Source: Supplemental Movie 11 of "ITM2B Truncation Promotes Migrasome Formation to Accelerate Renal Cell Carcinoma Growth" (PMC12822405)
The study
The authors work with human renal carcinoma 786-O cells and examine migrasomes, which are vesicular organelles that form at the ends or intersections of retraction fibers, the thin membrane tethers pulled from the trailing edge of migrating cells. They also study other cell types of the tumor environment, including macrophages.

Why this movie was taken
To watch tumor cells and macrophages together in live co-culture. 786-O cells express GFP-ITM2B 1-115, an N-terminal fragment of ITM2B (green). THP-1 cells expressing mCherry (red) were treated with PMA (100 ng/mL, 24 h) to differentiate them into macrophages, then co-cultured with the 786-O cells for 16 h. Single merged panel, time-lapse fluorescence imaging. The printed clock runs from 00:00 to 05:20 without units; hours:minutes is likely from the extent of cell movement, but not stated. White arrows are added in the first frame; their meaning is not explained. No scale bar is visible in the two frames seen.

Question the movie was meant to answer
How do the macrophage and the green tumor-cell-derived material around it behave over time, and does their relationship change?

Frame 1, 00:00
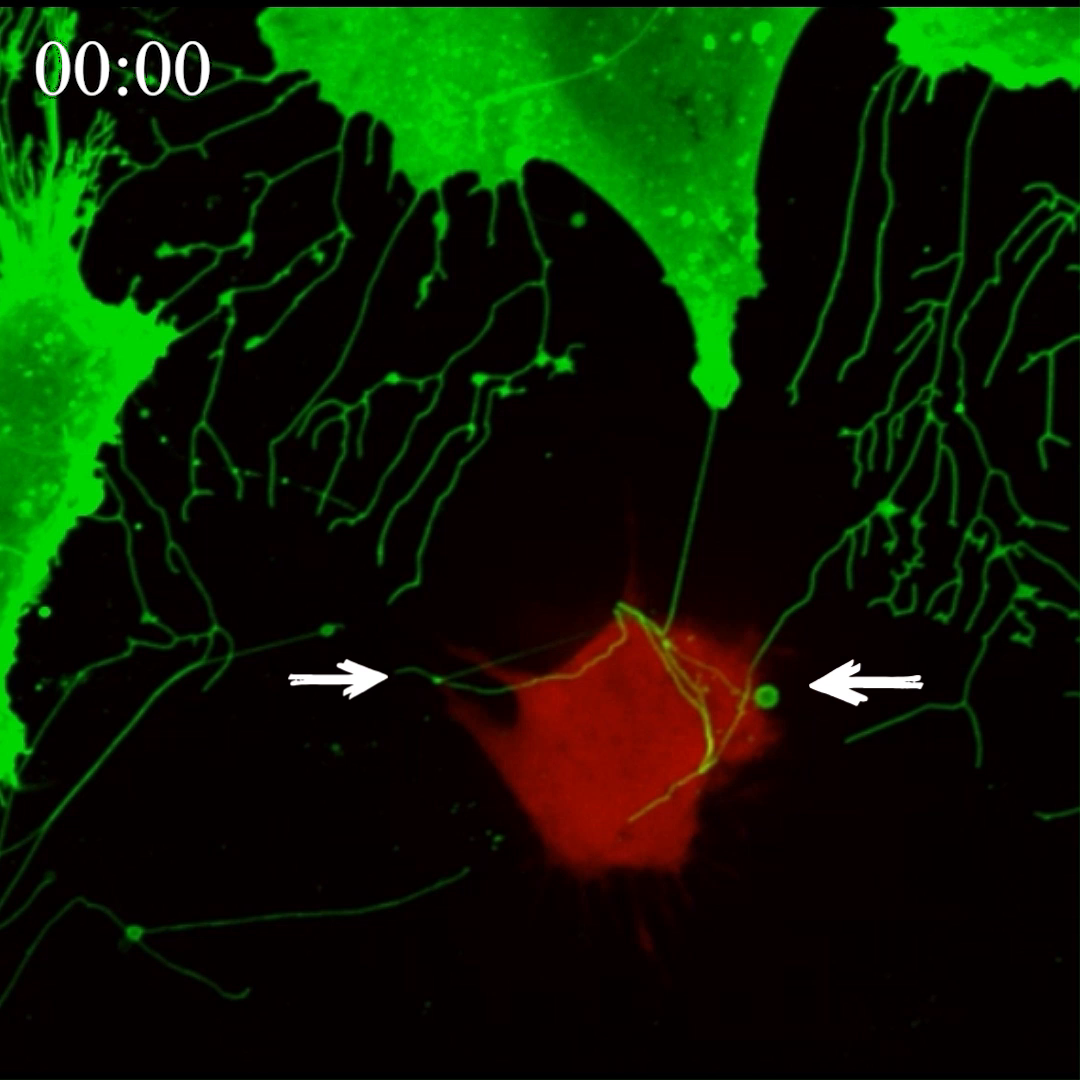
The 786-O carcinoma cells have left branching trails of retraction fibers, and a THP-1-derived macrophage now sits among them. As such a cell crawls, its rear edge retracts while adhesions hold some membrane to the substrate, drawing it into thin tubes. In migrating cells generally, migrasomes swell at the tips and branch points of these tubes and can be left behind as the fibers break, for neighbours to take up. GFP-ITM2B 1-115 outlines the tumor cells, their fibers and small swellings at ends and junctions. Those swellings fit migrasomes, though some may be fiber kinks or adhesion remnants.

The mCherry-filled macrophage is spread, with short protrusions, and is already in close contact with this material. Several fibers cross or bend along its body, one taut tether runs to it from the tapered tail of a tumor cell, and a round, ring-like vesicle of migrasome-like form lies at its edge. The bent, bundled fibers suggest that the macrophage has been pulling on them, but a single merged view cannot tell whether they lie over, under or inside it. The cytoplasm holds little obvious GFP cargo beyond a few faint spots. The movie can test whether the macrophage merely touches this network, drags it, or severs and engulfs it.

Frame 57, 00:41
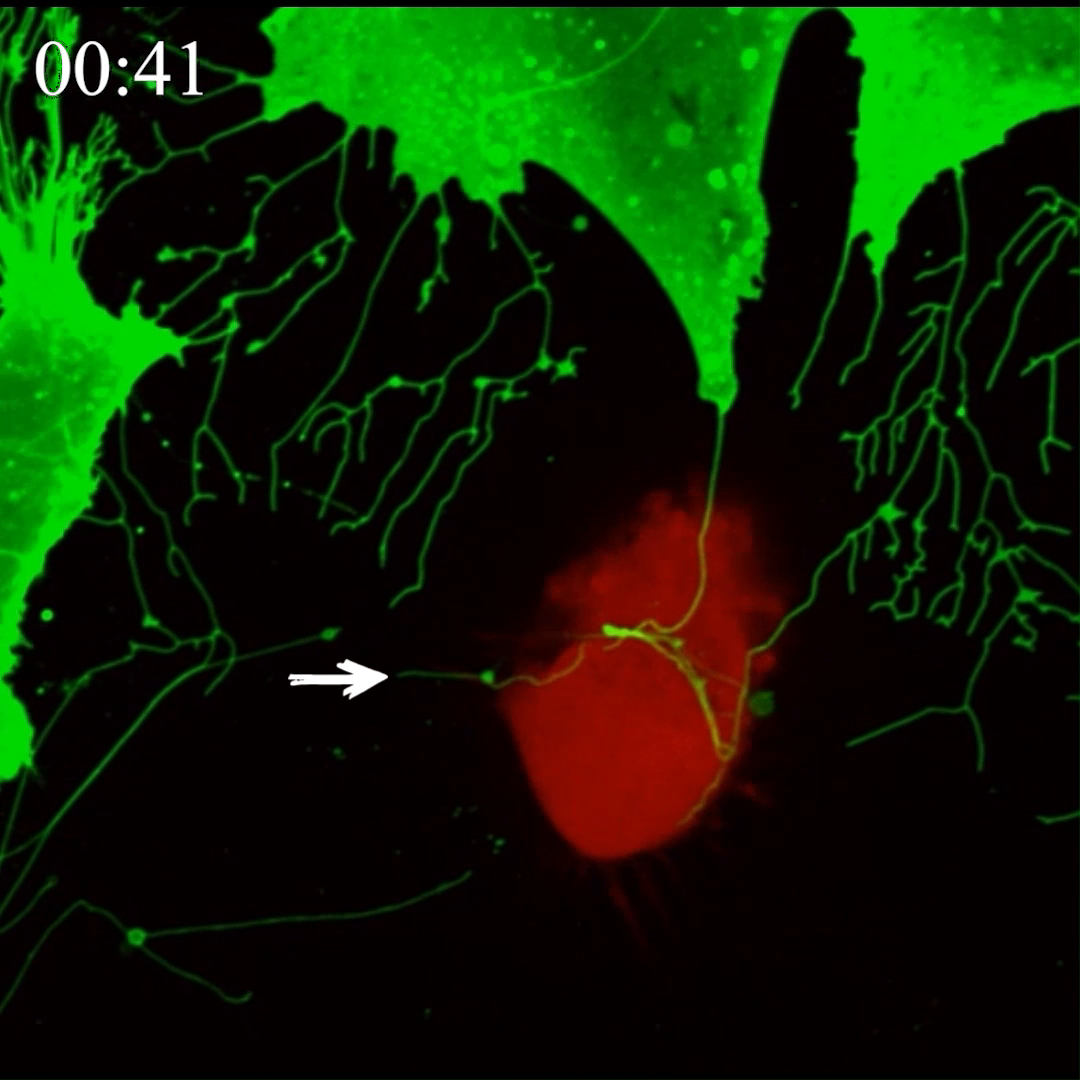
The macrophage is repolarizing and pulling on the fiber network, with no clear sign of engulfment yet. It draws in the pointed protrusions on one flank and spreads a broad, ruffled front toward the tumor cell's tapered tail, along the tether. Actin assembly at the front and myosin contraction at the rear would normally drive this. The attached fibers follow its shape: a small fiber swelling moves inward with the retreating flank while the fiber's outer end stays put, and the bundle on the body shifts toward the opposite edge. Fibers farther away barely move, which favours local dragging. The tether, taut before, now bends over the front but still joins the tail.

The ring-like vesicle stays against the macrophage's edge but flickers: it almost vanishes at 00:35–00:37 and is bright again at 00:40. Such a quick recovery suggests that it bobs through the focal plane, so dimming alone does not show uptake.

Meanwhile, the neighbouring tumor cell advances along two of its own retraction fibers, swallowing their near ends into a new protrusion. These fibers probably still serve as adhesive tracks for respreading.

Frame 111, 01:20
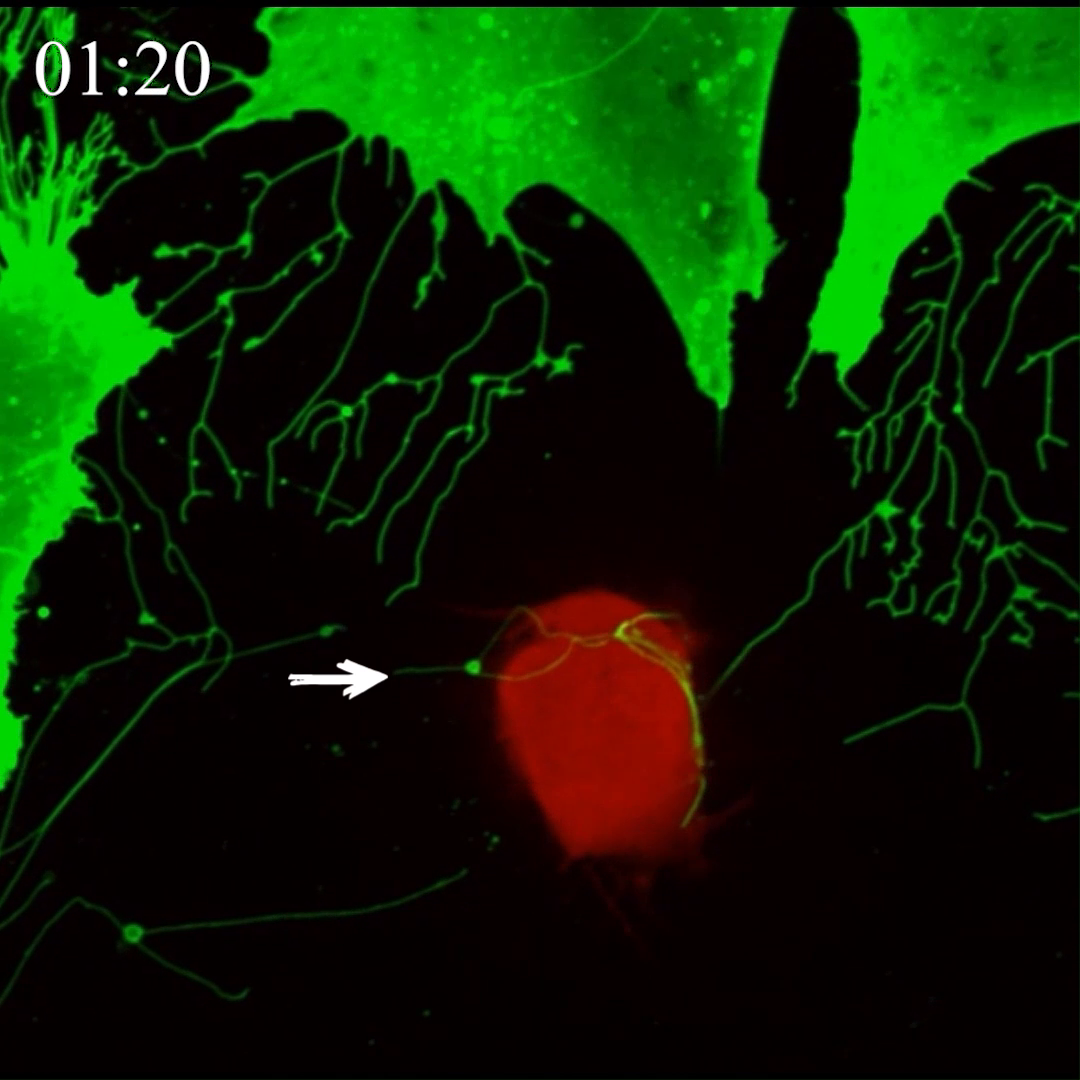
The macrophage abandons its advance toward the tumor cell's tail, contracting into a compact, probably thicker body and gathering its attached fibers inward. The ruffled front narrows until about 01:00, then largely collapses by 01:07. Loss of front adhesion with myosin-driven cortical contraction could explain this abrupt change. Pulling is now direct: at 00:57 a short protrusion reaches along the neighbouring network's fiber and kinks it, and the fiber straightens toward the cell as the protrusion withdraws.

At 01:03–01:04 the tether loses its visible middle. The macrophage's piece bends into a hook, which could mean severing, but the tail's piece stays straight and fades smoothly outward, as a taut tether lifted out of focus would.

The ring-like vesicle disappears from the edge just as mCherry ruffles sweep over its place at 00:44; a blur against the margin at 00:46–00:47 is gone by 00:50. This is a well-timed candidate for capture, but no matching GFP-filled vesicle appears inside, so engulfment remains unproven. The fiber swelling on the opposite flank persists outside the cell.

The neighbouring tumor cell advances farther along its old fibers, strengthening the track interpretation.

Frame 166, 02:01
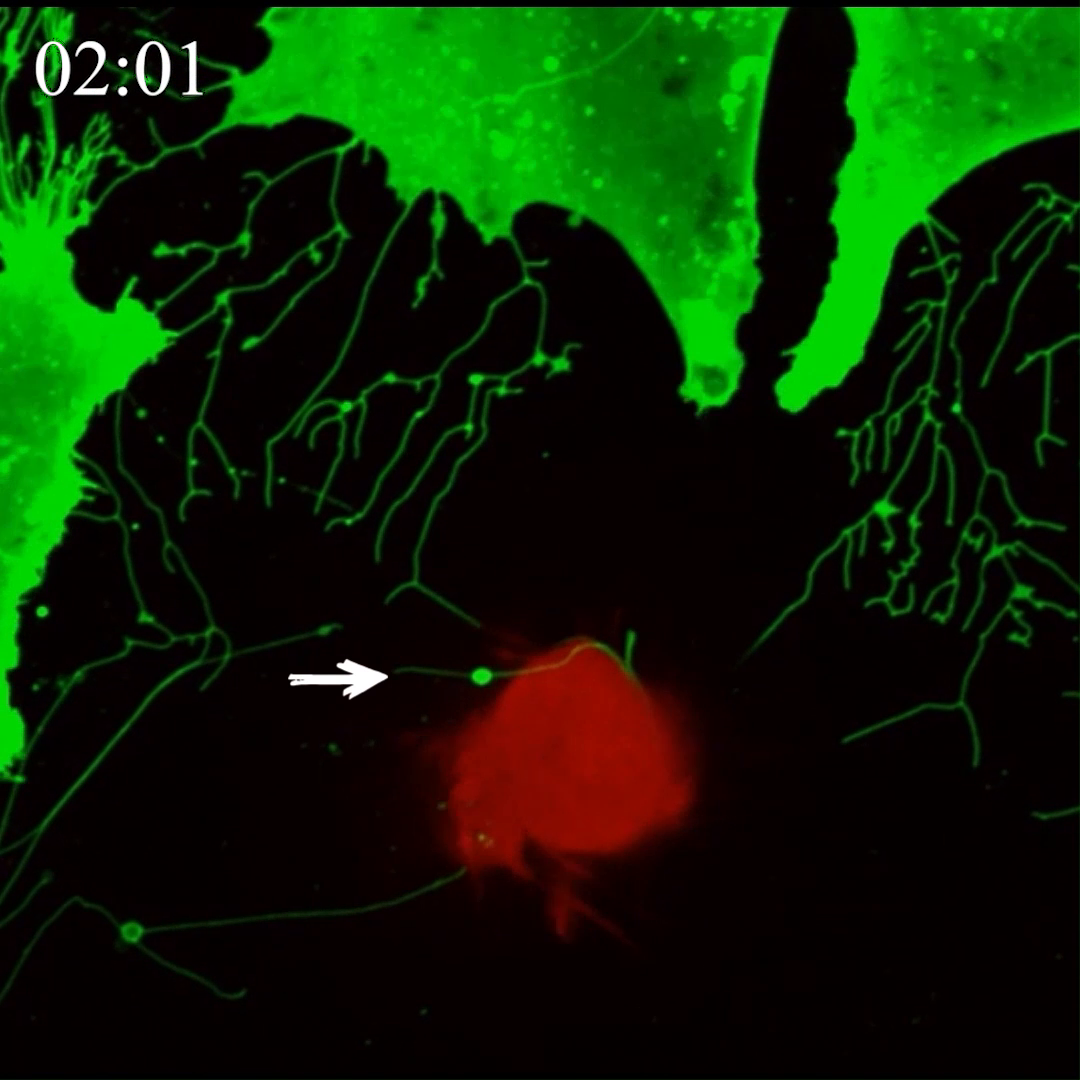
The macrophage is turning away from the tumor cell's tail and exploring the opposite side, while its hold on the fibers is rearranged. After rounding up, it sends out short-lived ruffles and spikes, and from about 01:41 it spreads toward the isolated fiber. Its margin now covers GFP-positive specks that already lay on the substrate, so that overlap is not evidence of uptake.

The bundle along its flank fades progressively to a small projecting stub, and the GFP signal overlying the cell falls by nearly 90% between 01:19 and 02:05. The fibers may be slipping off, moving out of focus or being internalised, but no GFP-filled compartment appears. By 02:01 the upper loop between the fiber swelling and the macrophage is gone. The swelling is brighter and less ring-like, possibly because membrane drained into it or the focus changed. Meanwhile, a straight strand now joins a neighbouring network fiber to the macrophage's edge, probably a tether pulled out by a retracting protrusion.

The tail broadens into a blunt lobe, but its tether stub remains: faint at 01:28, it is visible again at 01:31 and begins to tilt toward the moving macrophage. The two cells may therefore still be linked outside the focal plane.

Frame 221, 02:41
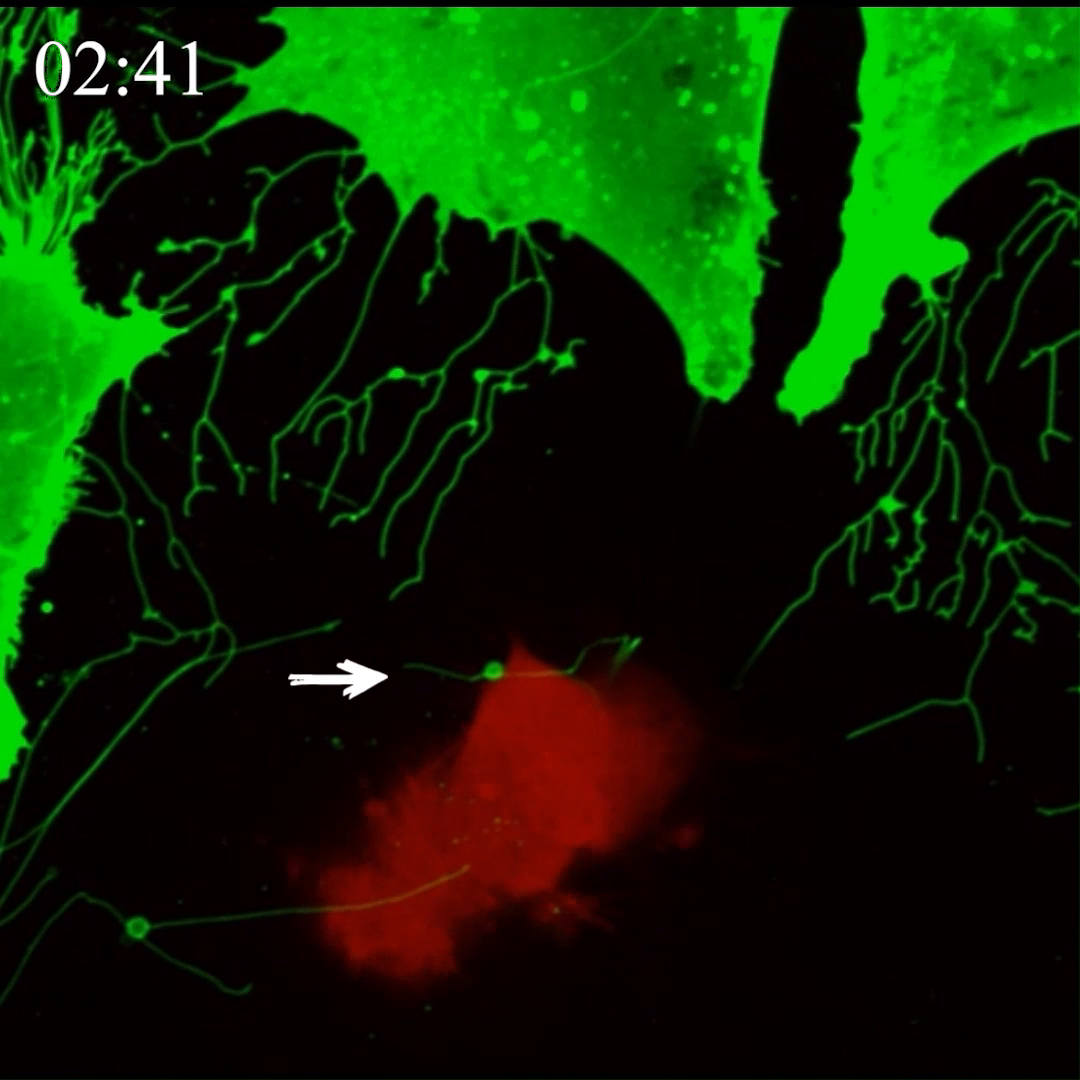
The macrophage has committed to migrating away from the tumor cell's tail, dropping some fibers and crawling across others. Unstable ruffles give way to a broad lamella from about 02:14, probably driven by branched actin. It spreads over the isolated fiber, whose inner end and path hardly change, so the cell covers this fiber without visibly dragging it.

At its rear, the straight strand recoils toward the neighbouring network by 02:07, consistent with a loaded tether letting go. As the body withdraws, the bent fiber and stub are exposed as zigzags beyond the margin, but the long flank part of the bundle does not return, so its fate stays open. The tail's tether stub has swung to point at the departing macrophage by 02:33, which favours a surviving link out of focus.

A large GFP vesicle, about as wide as the one lost earlier, appears against the margin at 02:12 and brightens by 02:20. A mCherry protrusion extends over it at 02:22–02:24 as it fades, leaving a faint blur nearby until 02:40. It may be the same vesicle carried by the cell; this is active handling, but engulfment is not shown. GFP specks within the flattened cell could be ingested fragments or substrate debris.

The neighbouring tumor cell sends a lobe over its fiber roots.

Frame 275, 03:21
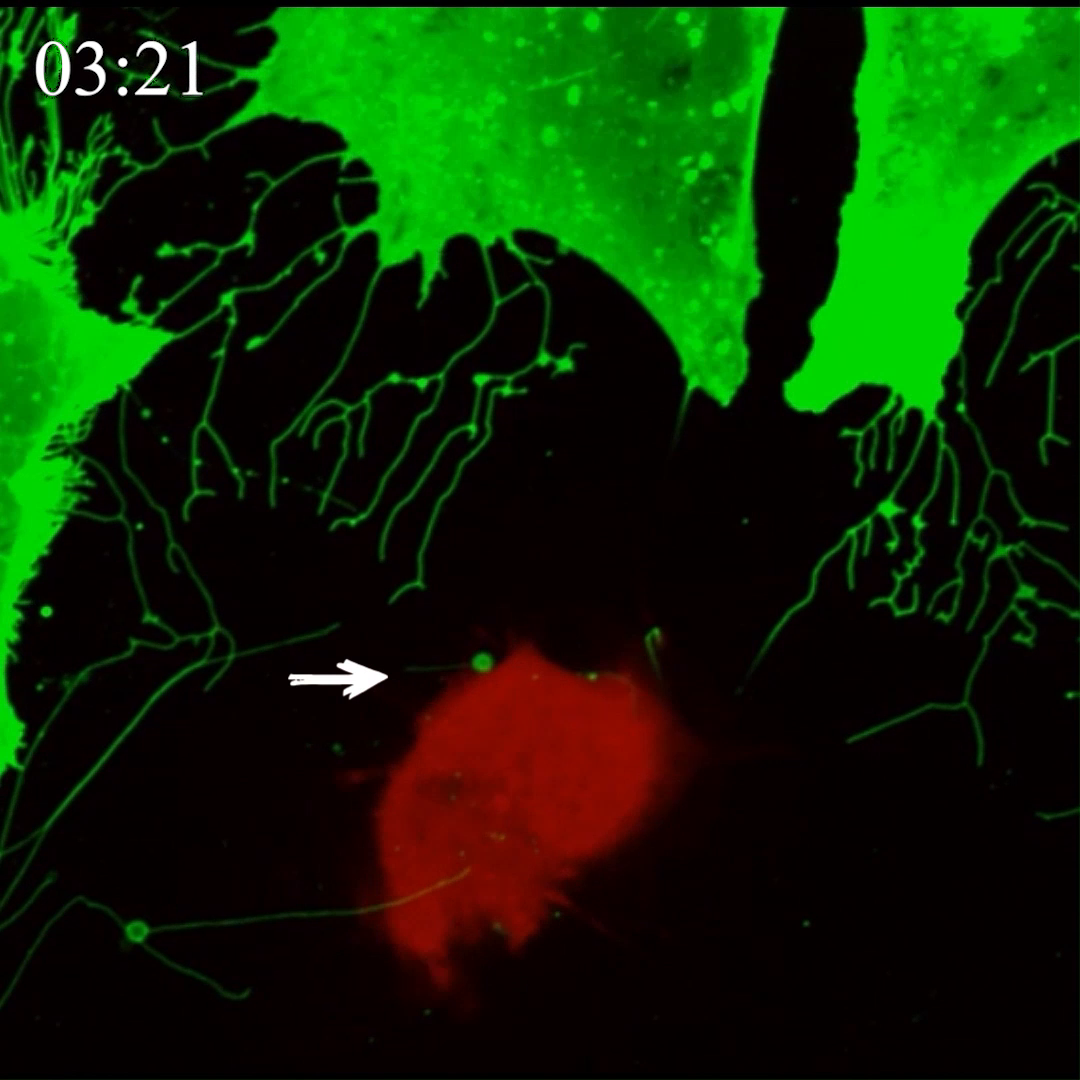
The macrophage has halted its migration away from the tail and retracted its new front, leaving the isolated fiber intact. The front is unstable until 03:14, while the elongated cell shortens from about twice as long as wide at 03:04 to a compact oval by 03:24. Its spread area hardly changes, so cytoplasm is mainly redistributed as the front narrows and the flank bulges, probably through actomyosin tension with weakened front adhesion. The isolated fiber keeps its path, inner end and ring-like swelling, so here the macrophage crossed the fiber without visibly cutting or engulfing it.

At the opposite edge, the fiber between the near swelling and the bundle snaps abruptly at 02:49–02:50. One free end curls back and collapses into bright beads on the macrophage's margin, while a hooked stub remains beyond it. The sudden recoil favours rupture under load over simple loss of focus. The swelling stays outside. From about 03:16 a small GFP-positive fragment shows in the ragged margin beyond the isolated fiber; whether it is held or ingested is unclear.

The neighbouring tumor cell fills the gap between its tail and fiber-root lobe, mostly by 03:08. It overruns the fiber roots while distal branches stay anchored, suggesting respreading along adhesive tracks and possibly membrane recovery.

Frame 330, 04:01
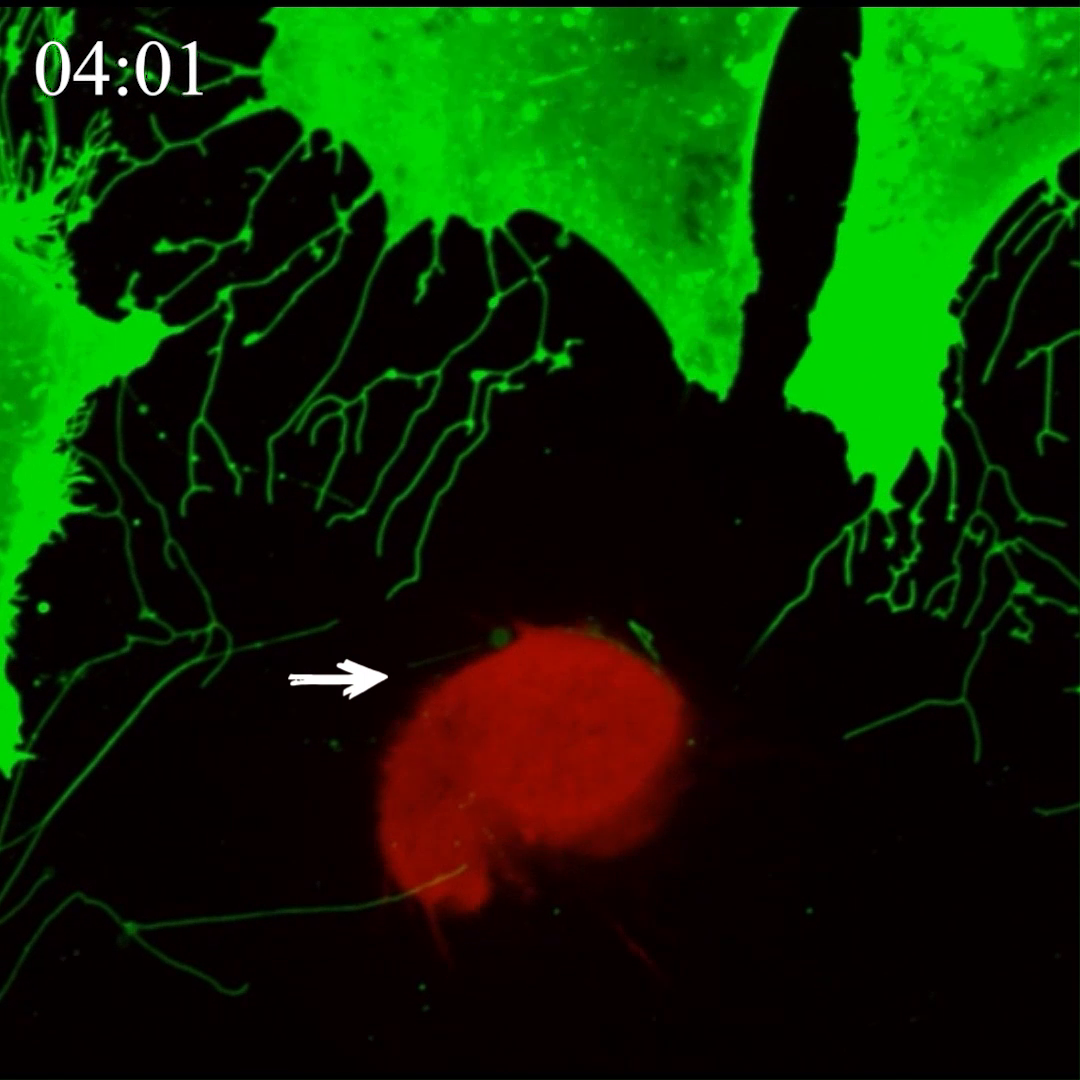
The macrophage is swinging back toward the fiber bundle but still shows no clear engulfment. Its ragged trailing margin retracts, and by 03:41 the opposite side bulges into a smooth dome, leaving a lobe over the isolated fiber and giving a comma shape by 04:01. The GFP-positive fragment at the ragged margin fades by about 03:31. Thin mCherry-positive strands beyond the retreating edge are probably the macrophage's own retraction fibers. Cortical contraction pushing cytoplasm toward the less constrained side could explain the new shape.

The near swelling shifts slightly outward with the margin, suggesting contact or tethering. It dims after 03:52, but the isolated swelling, away from the macrophage, also loses over a third of its brightness by 04:02, while substrate fibers and most other swellings hold theirs. A small focal shift that affects only tall vesicles, or loss of membrane from both, could explain this; fading alone does not show uptake. The hooked stub bends and partly overlaps the advancing edge, and a faint fiber line now follows the dome's margin. The isolated fiber's inner end stays put under or over the lobe, implying firm anchorage.

The neighbouring tumor cell closes its remaining notch by 03:41, then narrows into a protrusion that reaches the star-shaped fiber junction by 04:01. Distal branches hold position, again favouring guided respreading.

